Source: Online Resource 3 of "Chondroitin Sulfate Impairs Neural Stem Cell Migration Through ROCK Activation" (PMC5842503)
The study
The authors culture neural stem cells from the subventricular zone of adult C57BL/6 mice and test how chondroitin sulfate (CS), a sugar chain found in the glial scar after brain injury, affects their migration, protrusions and cell-matrix adhesions, and whether RhoA/ROCK signalling is involved.

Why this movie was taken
It belongs to the adhesion dynamics experiment. Dissociated cells were nucleofected with paxillin-GFP, which marks cell-matrix adhesions (bright in this greyscale image), and plated on laminin or laminin + CS. Imaging by TIRF, which shows only the layer close to the glass, began about 40 min after plating. Single panel. The methods give one image every 3 s for 8 min, which fits the 161 frames; no clock or scale bar is printed. The file has no descriptive caption: from the file order this is probably the cell on laminin alone, with Online Resource 4 on laminin + CS, but the substrate is not confirmed.

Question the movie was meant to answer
How do paxillin adhesions near the cell edge behave over time on this substrate, in size, shape and lifetime?

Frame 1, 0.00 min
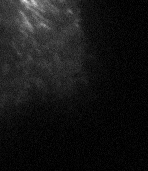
The system is the spread margin of an adult neural stem cell gripping its substrate. Integrins bind laminin outside the cell, and inside they recruit paxillin, talin, vinculin and other adaptors that couple them to actin. In other migrating cells, small nascent adhesions form under the protruding edge, and most dissolve within a minute or so. Those that engage actin and myosin tension elongate along the pull, and RhoA/ROCK promotes this maturation. Paxillin-GFP therefore reports where adhesions assemble, how long they last and when they come apart. The experiment asks whether CS shifts that balance; this cell is probably on laminin alone.

At the start, about 40 min after plating, the cell already holds mature-looking adhesions. The brightest paxillin forms elongated, roughly parallel streaks set back from the margin and pointing obliquely outward, as expected if they are aligned with contractile actin bundles, which are not labelled here. Ahead of them lies a broad, thin lamella with diffuse, mottled paxillin, probably a mix of cytosolic protein near the glass and weak contacts. Only a few small paxillin spots sit along one stretch of the edge, and these could be young adhesions. One frame cannot tell whether this margin is advancing, holding or retracting.

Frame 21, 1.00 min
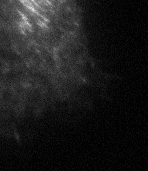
The cell is now protruding, and new adhesions form as the margin advances. Thin lamella has spread over previously empty substrate on the lower and outward sides, probably by Arp2/3-driven actin assembly, which is not labelled. Faint thin spikes, probably filopodia, lead parts of this advance. Far ahead of the old adhesions, one such faint line crosses empty ground by about 0.45 min, and a small paxillin streak then condenses along it and strengthens to 1 min. Another small adhesion beside the outward margin also strengthens. Both point roughly outward, so they may be coupling to actin, but their survival is still untested.

The mature adhesions do not disassemble. Their closely spaced parallel streaks sharpen abruptly at about 0.35 min together with the whole lamella, so better focus explains much of that step. Paxillin near them then rises more slowly until about 0.9 min, which may include real recruitment along neighbouring actin bundles. Of the small spots on the upper edge, one weakens while another persists, so turnover is selective. A diffuse paxillin patch in mid-lamella, faintly present from the start, becomes stronger but has not condensed into a clear streak.

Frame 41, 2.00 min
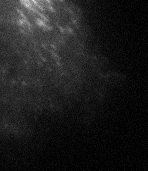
The cell is sorting its young contacts: some near the advancing margin fail, while others in the lamella organise. The far-forward streak and the adhesion near the outward margin lose paxillin gradually from about 1.2 min. Both are very faint or gone by 1.9 min, so each lasted well over a minute, and pointing outward did not ensure survival. Thin lamella nevertheless keeps spreading, with the outward tip advancing until about 1.5 min, so protrusion there does not depend on those two contacts lasting. A weak, bent paxillin streak forms within this tip and remains at 2 min, fainter but not lost.

Farther back, the diffuse mid-lamella patch condenses into narrow segments aligned with the older adhesions, and new short adhesions appear between the mature group and the upper edge. Paxillin is probably being recruited along actin bundles under tension, although neither actin nor force is shown. The mature adhesions persist. Their abrupt dimming near 1.95 min comes with blurring of the whole cell and more haze around it, so it is better read as a focus change than as disassembly, and it also weakens the tip streak.

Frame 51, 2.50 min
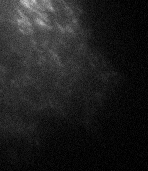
The cell keeps its established adhesions, and little turnover can be shown in this half minute. The whole lamella blurs steadily while its total paxillin signal stays about level, so focus is drifting and the weakest contacts become hard to follow. The row of mid-lamella segments persists as a narrow, outward-pointing streak, while its shorter neighbour becomes barely distinct, a change the blur could produce alone. Of two small spots deeper in the lamella, one loses about two thirds of its paxillin signal between 1.85 and 2.25 min, more than its neighbours, so partial disassembly is likely. The other survives faintly.

The innermost mature cluster holds its paxillin, and the short adhesions near the upper edge also last the whole interval. The cell's main grip is therefore stable over this time.

Protrusion has become uneven. The outward tip stalls, while very faint paxillin haze spreads beyond the lower margin, with a weak spot near its front by 2.5 min. That fits new thin lamella there, but the spot is too recent to call an adhesion.

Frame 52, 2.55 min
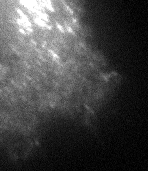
The adhesions themselves have not measurably changed here. Within one 3 s interval the signal rises about 2.4-fold in adhesions and diffuse haze alike, with no gain in contrast between them. Paxillin recruitment would be local and slower, and refocusing would sharpen the contacts, so a change in excitation, exposure or gain is the likely cause. The largest mature clusters now reach the top of the recorded range, which hides further changes in them.

The stronger signal stands out better from noise and shows a well-anchored cell. The mid-lamella streak is a compact, outward-pointing adhesion, and the contacts near the upper edge are distinct short plaques on the same axis, consistent with a shared direction of pull. Small spots and weak streaks dot the lamella around them.

At the front, paxillin marks a bent structure at the outward tip, a thin streak near the lower outward margin, and the weak spot in the lower protrusion. The tip structure and the spot were faintly present before; the streak's age is uncertain.

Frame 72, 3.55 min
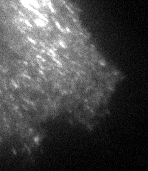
The cell is strengthening adhesions in its lamella while part of its older anchorage weakens. The mid-lamella streak persists throughout, and a spot behind it gradually strengthens into a distinct streak. Many short, mostly outward-pointing plaques then come into view around them within a few seconds, between 3.35 and 3.45 min, including a bright one toward the upper edge and an outer continuation of the mid-lamella streak. The whole cell sharpens and the haze outside it falls at that moment, so a refocus revealed many contacts that had probably assembled earlier. Their true birth times are not visible.

The innermost mature cluster instead loses paxillin, mainly between 3.05 and 3.35 min, and the refocus does not restore it, so partial disassembly is the better reading. One short adhesion near the upper edge lengthens, while its neighbour dims and recovers.

The lamella fills out along its lower outward side. At the tip, the bent paxillin structure disperses while the margin holds. The lower protrusion's weak spot has lasted the full minute and keeps brightening after the refocus, so it now counts as an adhesion, joined by small streaks ahead of it.

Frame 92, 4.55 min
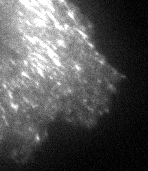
The cell is consolidating its grip by enlarging contacts that already lasted. In mid-lamella, the surviving streak and its neighbours thicken into a closely packed, parallel group, some nearly joined end to end, while the streak's outer end stays in place. Paxillin is probably being recruited along shared actin bundles, although neither actin nor tension is shown. The gain is probably real, because sharpness is nearly steady apart from a brief blur at 3.85 min. The joining is less certain, because by 4.55 min about a fifth of the group reaches the top of the recorded range.

A second anchorage forms along the upper margin. Isolated paxillin spots there become elongated streaks after about 4.2 min, forming a broken line that runs along the edge toward the tip, probably tracing a peripheral actin cable. Thin lamella with a small paxillin spot now extends beyond its upper part.

Ahead of the mid-lamella group, a new adhesion condenses by 4.2 min and persists. The lower protrusion keeps its established adhesion, but the small streaks ahead of it fade into diffuse paxillin, so turnover stays selective. The tip itself barely advances.

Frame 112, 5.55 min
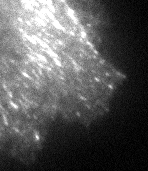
The cell is pushing new thin lamella out beyond its upper margin while it remodels contacts behind the front. Between about 4.75 and 5.0 min a faint sheet spreads past the broken adhesion line, so the line now marks a boundary behind a protruding edge. Along the line, paxillin brightens in the inner part and gathers into a compact plaque midway.

The adhesion that condensed ahead of the mid-lamella group first grows a tail toward the cell body, its outer end nearly fixed, then thins after about 5.2 min to a faint streak. Inward growth fits assembly along an attached actin bundle, as paxillin adhesions elongate in U2OS cells [PMC3726642]. Elongation did not protect this contact from losing paxillin, although it is not yet gone. Neighbours stay sharp, making defocus an unlikely cause. The mid-lamella group is too close to the top of the recorded range to judge.

New spots and short streaks meanwhile appear or sharpen behind the outward margin, mostly after 5.2 min, though that margin barely advances. Assembly there is evidently not tied to net protrusion at this moment. The lower protrusion's adhesion persists.

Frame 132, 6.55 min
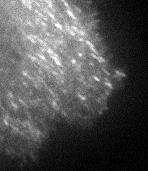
The cell is shifting its adhesions outward: the large inner contacts lose paxillin while younger ones near the margin hold or strengthen. The mid-lamella group dims along its whole length, and by 6.55 min its inner contacts are blurring into haze while its outer streak stays distinct, so partial disassembly from the body side may be starting. A focus shift near 6.25 min adds some abrupt dimming, but the contacts behind the outward margin stay sharp, and one lengthens inward. Ahead of the group, the thinned streak regains paxillin as a compact spot by about 5.8 min and keeps it.

The upper margin gains little ground. The thin lamella already beyond the broken line becomes denser toward the tip, while its far part turns ragged and starts to withdraw. The line's outer part fuses into a longer streak, and the midway plaque disperses, so its compaction was brief.

Below the outward margin, a thin pointed process extends from about 5.7 min and fades after 6.25 min as lamella rounds out at its base, a brief exploratory protrusion. The notch above the lower protrusion fills with lamella, and an adhesion with a tail toward the body forms behind it after about 6.05 min. The lower protrusion's long-lived adhesion finally breaks up after 6.05 min, about four minutes after its spot appeared.

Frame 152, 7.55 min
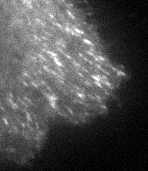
The cell is laying down a new field of adhesions in the outer lamella. From about 7.05 min, thin, parallel, outward-pointing streaks fill the previously sparse zone behind the tip. A lasting adhesion there widens, and its neighbours crowd around it into a cluster. Paxillin is probably being recruited along several actin bundles sharing one pull, although slightly better focus may sharpen the faintest streaks. The tip's paxillin lengthens inward and lamella fills in beside it, yet the tip advances only slightly.

The new adhesion near the notch enlarges into a bright plaque. The mid-lamella group keeps its outer streak while its innermost part stays weak, so the loss from the body side was only partial. Ahead of it, the compact spot disperses by about 6.70 min, some two and a half minutes after that contact first condensed, and a thin streak forms in almost the same place, perhaps reusing the same actin track.

The upper margin behaves differently along its length. Its far part withdraws steadily through the interval, leaving faint strands, perhaps retraction fibres, while the part nearer the tip gains lamella by about 6.75 min and mostly holds it. The fused streak nearby shortens to a compact plaque.

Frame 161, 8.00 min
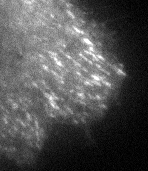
The cell ends the movie still moving its grip outward. Inner contacts on the body side of the mid-lamella group, and the inner part of the upper-margin line, lose paxillin. Farther out, the compact upper plaque thickens and a spot brightens between it and the streaks toward the tip, nearly joining them. Outer contacts stay sharp, so selective disassembly fits better than defocus, though haze near the body may hide some inner ones.

The plaque near the notch lengthens outward, and a thin streak forms along the lower protrusion's side after about 7.85 min, perhaps along an edge actin bundle. Faint lamella spreads again beyond the upper margin, so its withdrawal was one phase of a protrusion-retraction cycle. A thin process, probably a filopodium, appears below the outward margin by 7.80 min and lengthens.

Over eight minutes, short-lived contacts coexist with elongated ones lasting minutes. Testing a CS effect requires the matched cell.

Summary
Integrins bind the substrate outside the neural stem cell, and paxillin helps build the contacts that can link them to actin inside. Protrusion supplies new ground for contacts. In other cells some contacts elongate along actin bundles, which needs myosin-driven actin flow but only modest tension [PMC3726642], while others dissolve. Actin and force are not shown here.

At 0 min, elongated paxillin adhesions sit behind a thin, weakly marked lamella. The outward tip advances mainly between 0.5 and 1.5 min, then nearly stops, while two young contacts near the front appear and are almost gone by about 1.9 min. A jump in signal at 2.55 min is a change in excitation, exposure or gain, and a refocus near 3.4 min reveals many adhesions of unknown age. From 3.5 to 4.55 min, mid-lamella streaks strengthen and a broken adhesion line forms along the upper margin, with thin lamella spreading past it near 4.9 min. The innermost mature cluster loses paxillin from about 3.05 min, and other inner contacts weaken late. From 7.05 min, parallel streaks fill the outer lamella. By 8 min, the cell's most prominent anchorage has moved outward: the outer lamella's share of the adhesion signal rises from about a fifth at 3.8 min to three fifths, mainly through new assembly ahead and disassembly behind.

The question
The movie answers partly. Adhesions begin as spots or diffuse patches, and some become narrow, outward-pointing streaks or thicker plaques (3.55, 6.55 and 8.00 min). Sizes can only be compared within the cell, because there is no scale bar. Lifetimes vary: two early contacts last well over a minute, one ahead of the mid-lamella group about two and a half minutes and the lower protrusion's adhesion about four. The mid-lamella streak arises from a patch faintly present at the start and persists to the end, so its full lifetime is unknown. Focus shifts near 0.35, 1.95, 3.4 and 6.25 min and the top of the recorded range make births, brightness and size unreliable. The cell in Online Resource 4 shows fewer, longer adhesions, but one cell per movie, on substrates not confirmed here, cannot show a CS effect or test RhoA/ROCK.

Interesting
First, the mid-lamella streak keeps its outer end almost fixed from about 3.5 to 8.00 min, while paxillin around its body side grows and then fades. Its outer end may be the more stable integrin attachment. I am fairly sure of the position, less of the cause, and saturation blurs the growth near 5 min. Integrin and actin imaging with traction force microscopy, and photobleaching of each end, would test this.

Second, adhesions multiply behind a nearly stationary tip, mostly after 7.05 min. Contact assembly may thus be partly uncoupled from net advance, or may prepare a later one. The pattern is clear, its purpose speculative. Longer imaging with an actin marker, and acute Arp2/3 or ROCK inhibition, could separate these.

Third, thin lamella spreads near 4.9 min, withdraws over the next minutes along its far part and spreads again just before 8 min beyond the upper-margin adhesion line, which may anchor a peripheral actin cable. The cycle is moderately certain, the cable a guess. Kymographs with labelled actin and myosin, then laser cutting along the line, would test it.

